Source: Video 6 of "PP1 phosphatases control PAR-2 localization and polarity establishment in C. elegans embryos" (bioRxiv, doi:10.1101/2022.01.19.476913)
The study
The authors ask what role PP1 phosphatases (GSP-1 and GSP-2) play in the polarity of the one-cell C. elegans embryo, and in the behaviour of the posterior polarity protein PAR-2. They deplete the phosphatases by RNAi and edit a PP1 docking motif in the endogenous gfp::par-2 gene.

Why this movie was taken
It compares early divisions in two live embryos. Left, gfp::par-2° (control: from a mixed population of worms either homozygous for wild-type gfp::par-2 or heterozygous with one RAFA copy). Right, gfp::par-2(RAFA), homozygous for a docking motif changed from RLFF to RAFA. Imaging is midplane DIC (transmitted light, greyscale); no fluorescence is shown, so PAR-2 itself is not visible. Filming runs from nuclear envelope breakdown in the one-cell embryo (P0) to the four-cell stage. P0 divides into AB (anterior) and P1 (posterior). One frame every 10 s; each panel has its own clock (apparently min:s), ending at 30:50 left and 29:20 right. Anterior left, posterior right. Scale bar 5 µm.

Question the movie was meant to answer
How do the timing and layout of the first two rounds of division compare between the two embryos?

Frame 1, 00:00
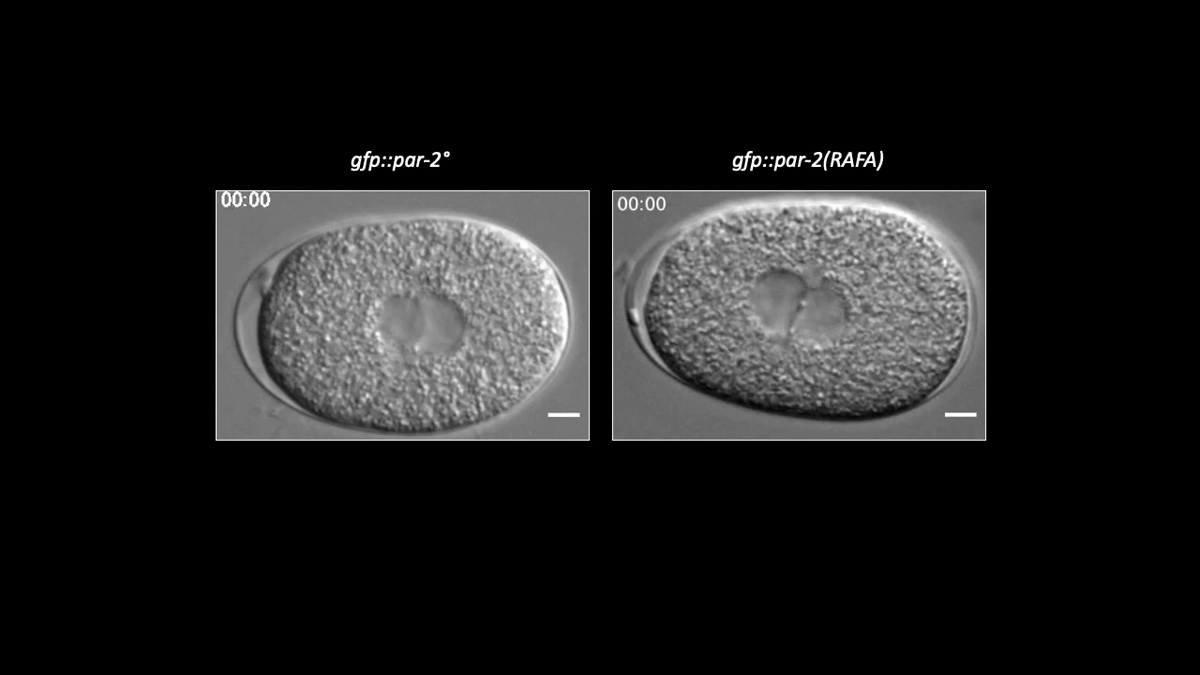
Each panel shows a one-cell C. elegans embryo, P0, inside its eggshell. Yolk and other granules fill the cytoplasm and are excluded from the two smooth pronuclei, one from the egg and one from the sperm. In normal zygotes, PAR-3, PAR-6 and PKC-3 hold the anterior cortex, and PAR-2 and PAR-1 hold the posterior. PKC-3 phosphorylation keeps PAR-2 off the anterior membrane. This polarity strengthens dynein-dependent pulling from the posterior cortex, so the spindle shifts backward and P0 cleaves into a larger AB and a smaller P1. AB then divides about two minutes before P1, with its spindle transverse while P1's lies along the long axis. The RAFA change should weaken PP1 docking on PAR-2, and PP1 probably opposes PKC-3 phosphorylation. Cell size, division order and spindle orientation therefore serve as the readout here, since PAR-2 itself is not visible.

Both zygotes are at the onset of mitosis. Their pronuclei have met and lie pressed together near the cell centre, with the boundary between them still visible, so the envelopes are only starting to break down. In the RAFA embryo the pair sits slightly oblique, and a granule-free notch at their junction probably marks a centrosome. Neither embryo has a visible spindle or furrow, and no clear polarity difference shows yet.

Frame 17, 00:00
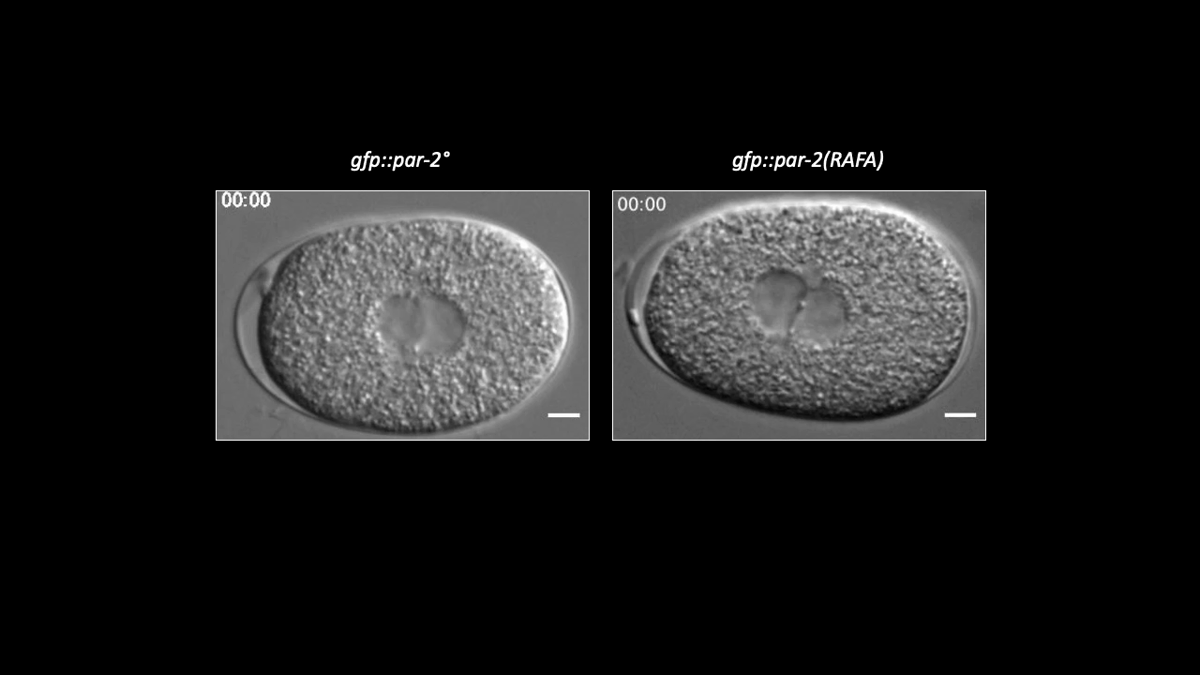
Neither zygote has advanced. Both clocks still read 00:00, and even the yolk granules, which jostle constantly in living cytoplasm, have kept their exact positions, so the opening image is being held and no biological time has passed. The stillness therefore says nothing about mitotic arrest or delay in either genotype. Both P0 cells remain at the start of nuclear envelope breakdown with their pronuclei pressed together, and this shared stage is the zero point against which furrowing of P0 and the later AB and P1 divisions can be timed.

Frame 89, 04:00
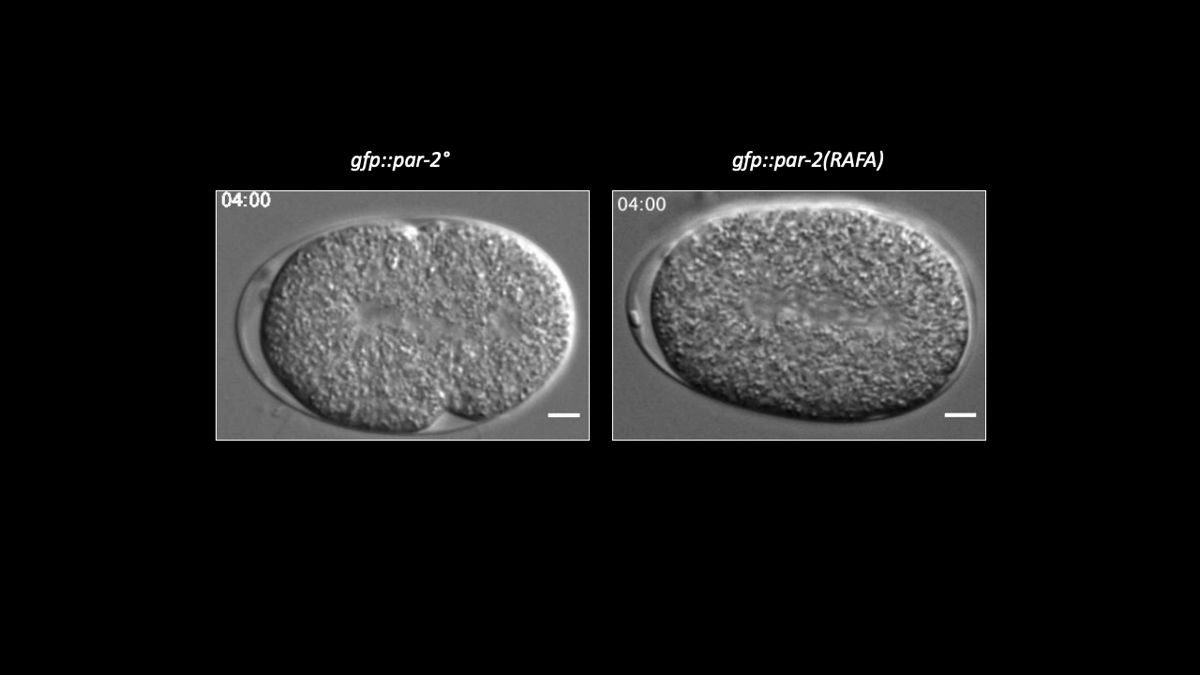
Both zygotes go through mitosis, but the control is ahead and more clearly asymmetric. Its pronuclear boundary can last be traced at about 01:00, and by 02:40 the granule-free spindle lies off-centre toward the posterior. It elongates while its tilt reverses between 03:10 and 03:20, then settles along the long axis by about 03:40, which fits the spindle rocking known from wild-type anaphase. Stronger posterior dynein pulling on astral microtubules probably drives this, leaving the posterior pole nearer its cortex than the anterior one. One flank indents at about 03:40, and opposed furrows are cutting in by 04:00, probably through a RhoA-activated actomyosin ring positioned by the spindle.

The RAFA zygote loses its pronuclear boundary only slightly later, at about 01:10–01:20, but its clear pronuclear area takes about a minute longer to shrink. It then builds a long-axis spindle that stays closer to mid-cell and shows no obvious rocking. At 04:00 it has elongated, so anaphase has probably begun, but no furrow is visible. More even cortical pulling, from weaker PAR-2 polarity, could explain the position. Part of the lag may simply reflect an earlier stage at time zero, so it is not yet evidence of slower mitosis.

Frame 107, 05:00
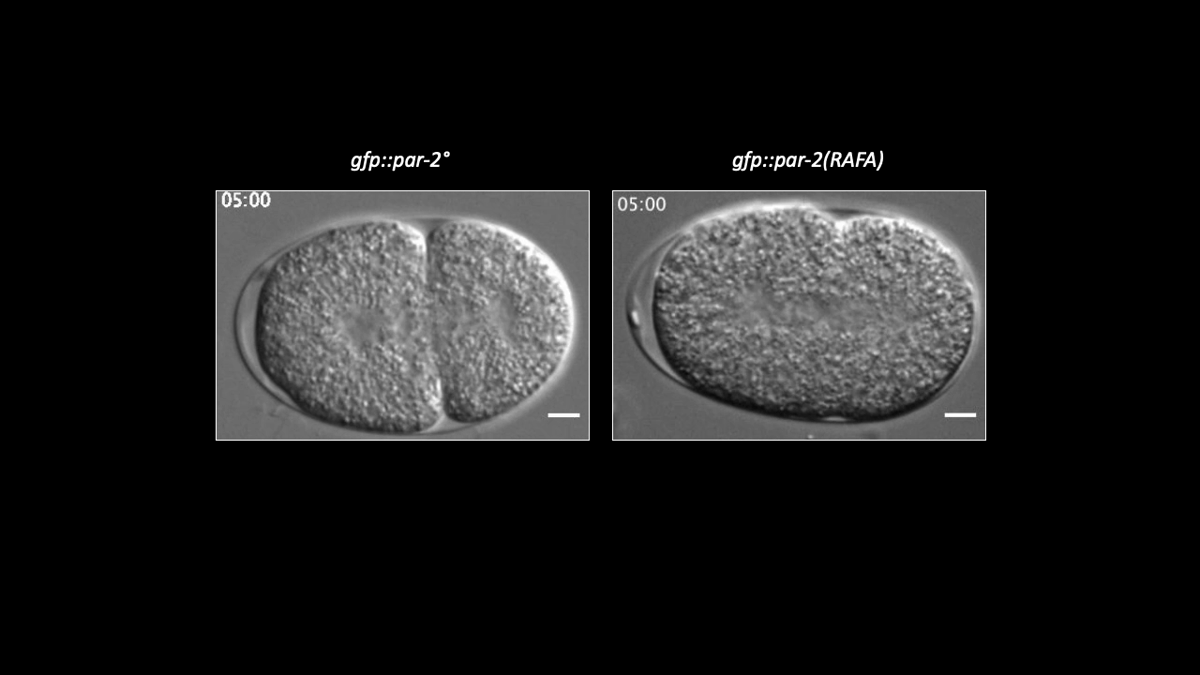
The control zygote is finishing cytokinesis while the RAFA zygote has only just begun it. In the control, the actomyosin ring keeps constricting, and the two furrows deepen from shallow notches until, at 05:00, a boundary can be followed across most of the cell. It separates a larger AB from a smaller P1, each with a granule-poor zone around its spindle pole. Final closure of the ring cannot be confirmed here.

The RAFA zygote first indents at about 04:40, on one side, with only slight flattening opposite by 05:00. Furrowing starts about a minute later than in the control (03:40), a lag still compatible with an earlier stage at time zero. One-sided onset is not itself a polarity defect: the control furrow also began on one flank, and ring closure is often eccentric in normal zygotes. The notch also lies somewhat posterior of mid-length, so the mid-cell spindle noted earlier does not yet predict equal daughters; some posterior displacement probably persists.

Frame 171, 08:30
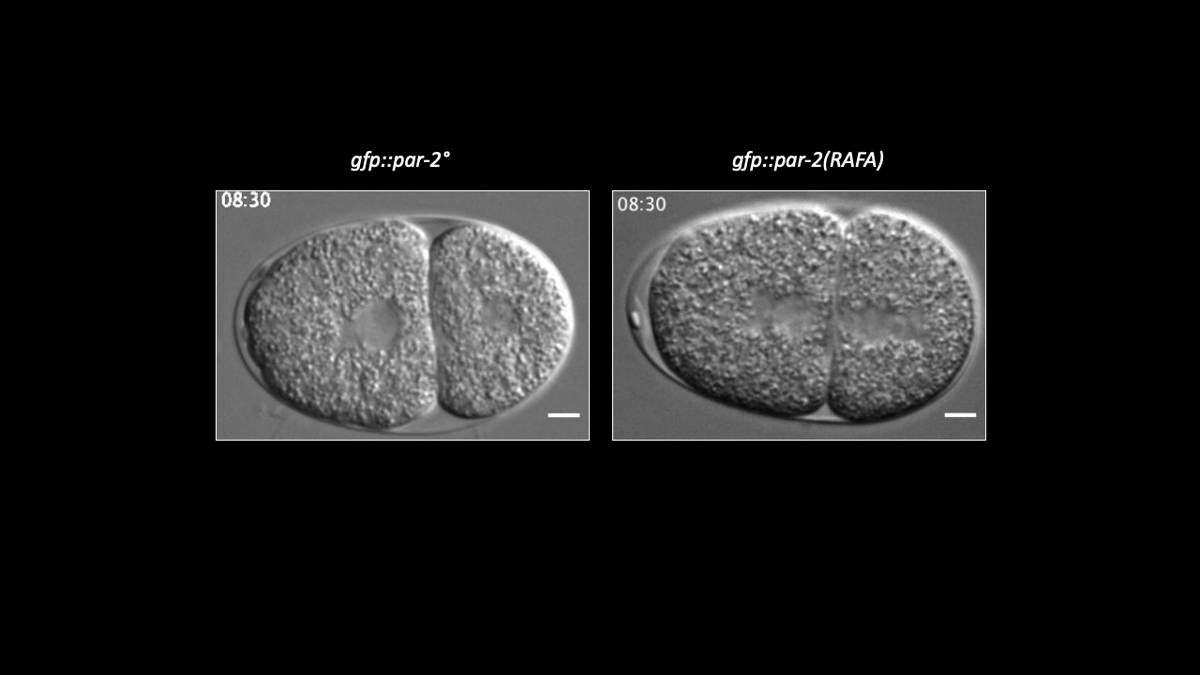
Both embryos finish partitioning P0 and return to interphase, with the control leading. In the control, nuclei reform beside the new AB–P1 boundary by 06:00. The AB nucleus then swells, as import through the rebuilt envelope and chromatin decondensation would produce, and moves toward its centrosome and the cell centre by 08:30. The P1 nucleus also moves off the boundary but stays smaller. At 06:00–06:40 P1's posterior centrosomal region is stretched into a transverse band, a shape known from wild type and attributed to strong posterior cortical pulling.

In RAFA, furrows oppose each other by 05:30, but a continuous boundary appears only around 07:20. Its AB is still clearly larger than P1, in about the control's proportion, so enough polarity persists to displace this cleavage. P1's clear zone stays elongated along the long axis, without an obvious transverse band, perhaps reflecting weaker pulling. At 08:30 its nuclei are less distinct and nearer the boundary, consistent with the lag.

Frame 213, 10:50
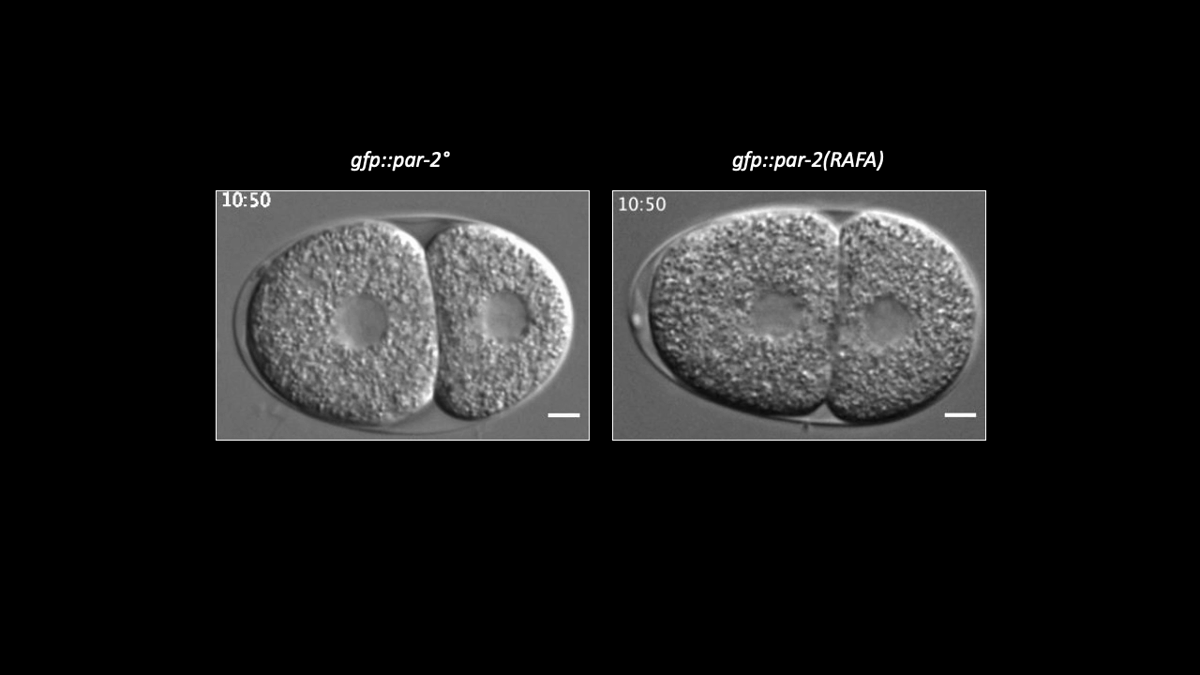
Both embryos spend this interval in interphase, rebuilding full-sized nuclei, and neither AB nor P1 shows envelope breakdown, a spindle or a furrow. In the control, the AB nucleus was already large and mainly rounds up while drifting a little further toward the cell centre. The P1 nucleus catches up, growing steadily from a small, faint disc to nearly AB's size. Nuclear import and DNA replication probably underlie this, although DIC cannot show S phase.

In RAFA, both nuclei become distinct from about 09:10, and P1's elongated clear zone shrinks to a compact area around its nucleus by 10:50, as expected when the large anaphase centrosome breaks down. Both nuclei still sit nearer the AB–P1 boundary than the control's do, which fits the earlier lag or weaker centring forces. Its two nuclei look similarly mature, but this does not establish synchrony. In wild type, AB enters mitosis first, partly through greater PLK-1 and CDC-25 activity, so envelope breakdown is the test to come.

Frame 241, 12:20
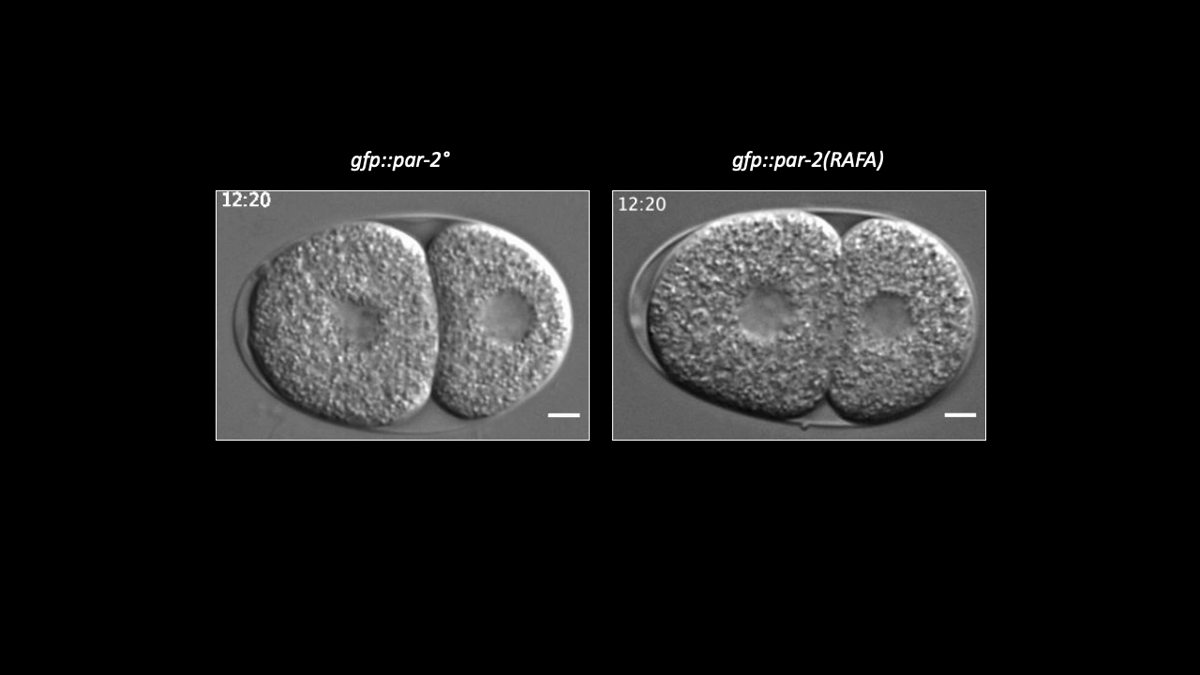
Both embryos remain in interphase, and neither AB nor P1 can be said to have entered mitosis. The control AB nucleus stays large and round until about 11:30, then looks smaller from 11:50 and indistinct by 12:20, as granules appear over its edge. Envelope breakdown would look like this, through CDK-1 and PLK-1 phosphorylation of lamin and nuclear pore proteins, but so would a nucleus drifting out of the single focal plane. The focal explanation is more likely, because AB shows no spindle-shaped clear zone, no asters and no mitotic rounding. P1's nucleus remains round and clear. The AB–P1 contact stays gently curved.

In RAFA, both nuclei are still intact at 12:20. The AB nucleus becomes rounder and shifts from the AB–P1 boundary toward its cell centre, while the clear patch beside P1's nucleus fills with granules. Late centring fits this embryo's earlier lag better than a lasting centring defect. The clefts flanking the AB–P1 contact also widen, perhaps as cortical tension rounds the cells. The order of mitotic entry remains untested in both embryos.

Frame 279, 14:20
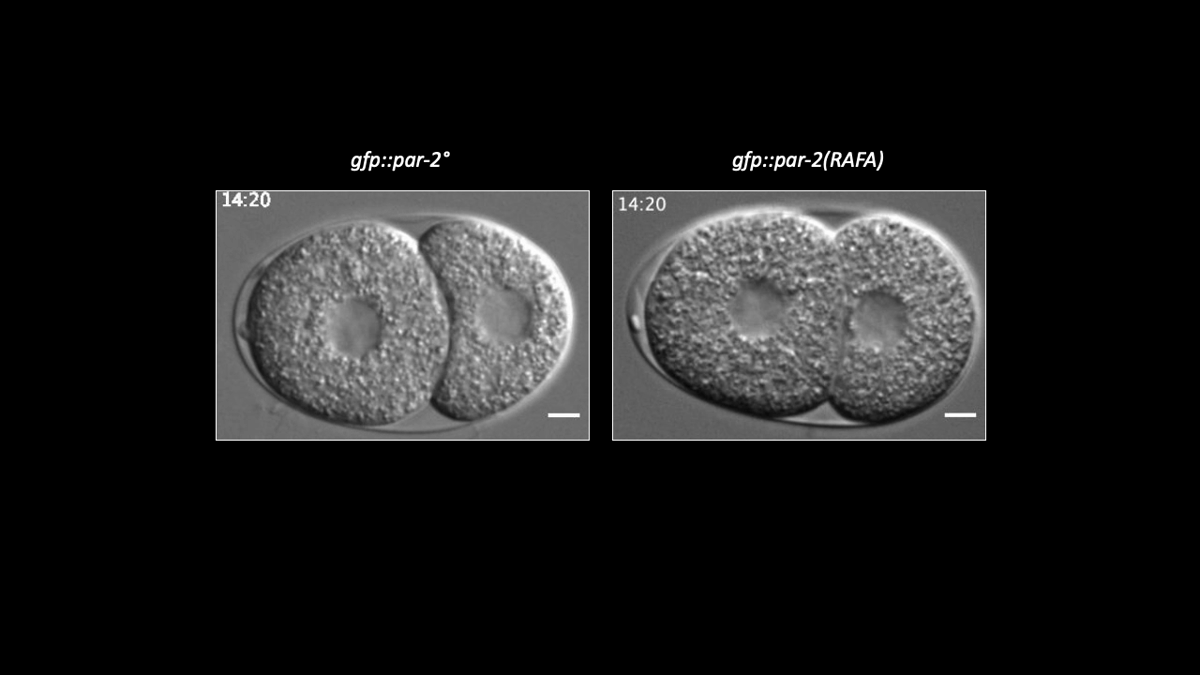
Neither embryo has entered mitosis yet: all four nuclei remain large and granule-free, with no spindle. The control AB nucleus is round and sharp from 12:40 and at least as large as before, so its envelope is intact, and the order in which AB and P1 enter mitosis is still unshown.

What does change in the control is the AB–P1 contact, which goes from gently curved to strongly bowed by 14:20, with AB bulging into a concave P1. Such a curve suggests that AB has higher cortical tension or internal pressure than P1. Actomyosin stiffening as AB nears mitosis is a plausible cause, since rounding commonly precedes mitosis in animal cells. The bow is not a fixed feature of normal embryos, however: another wild-type control from this study keeps a nearly straight contact until just before AB anaphase.

In RAFA, the contact becomes easier to trace but stays nearly straight, which therefore need not reflect the mutation. Its P1 nucleus ends close to that contact; P1 nuclei can move anteriorly as centrosomes rotate in wild type, but no rotation is resolved here.

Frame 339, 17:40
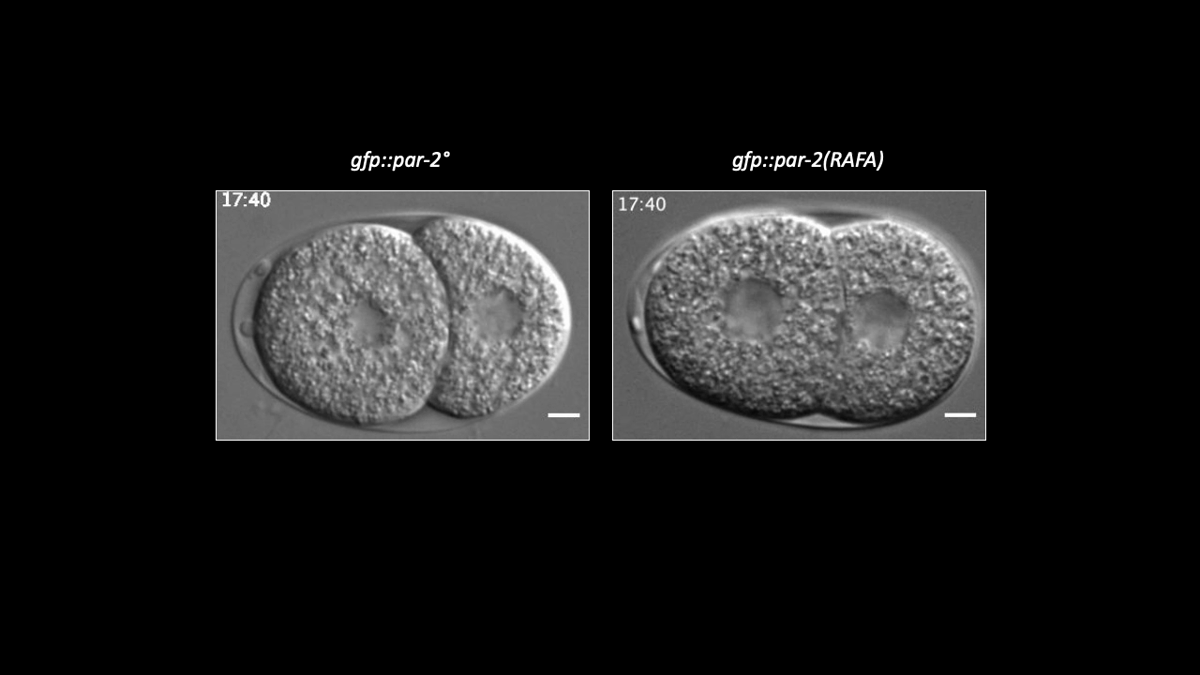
The control AB cell is probably entering mitosis ahead of P1. Its nucleus stays large until about 16:20, then falls to about half that area by 17:30–17:50, becoming an oblique clear patch with a ragged edge, as expected if the envelope is breaking down and granules are moving in. P1's nucleus also looks about a third smaller over the same minutes while staying round, so a shift of focal plane accounts for part of the change. AB's larger loss and ragged outline still favour mitotic entry, and AB rounds up and retracts from the anterior eggshell, which fits mitotic stiffening of its actomyosin cortex. A smooth streak behind P1's nucleus around 16:30–17:10 may be part of a centrosomal aster, but no spindle is resolved in either cell.

In RAFA, both nuclei reach their largest size and show no shrinkage by 17:40, so neither sister is at envelope breakdown. Their contact stays nearly straight, and AB shows no comparable rounding. RAFA AB therefore probably lags control AB, while the order of its sisters is still undecided.

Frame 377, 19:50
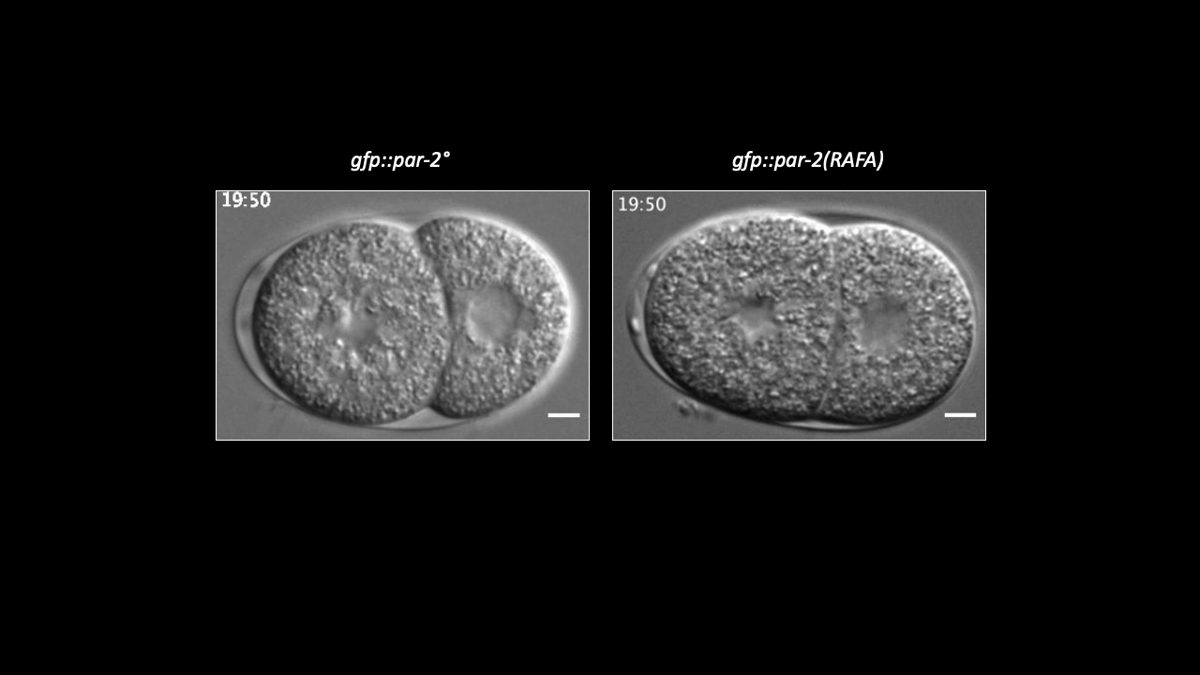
Both AB cells are now in mitosis ahead of their P1 sisters. In the control, a sharper focal plane at 19:50 shows P1's nucleus full-sized, round and smooth, while AB has only a ragged clear zone less than half that area. That contrast makes AB envelope breakdown secure, at some point after about 16:20, and the remaining zone fits a spindle region whose axis is unresolved. P1 has clear zones on the anterior and posterior sides of its nucleus at 19:50. These are probably centrosomal asters already aligned on the long axis, the arrangement that wild-type P1 reaches through dynein-dependent rotation. The rotation itself was not seen, and the sharper focus may have revealed the zones.

In RAFA, the AB nucleus shrinks from about 18:40, loses roughly half its area by 19:10–19:30 and is a small, pointed clear area by 19:50, while P1's stays large and only blurs at the end. AB therefore leads here too, so some cell-cycle asymmetry probably persists. The length of that lead depends on when P1 breaks down, and no aligned asters are distinguishable in RAFA P1 yet.

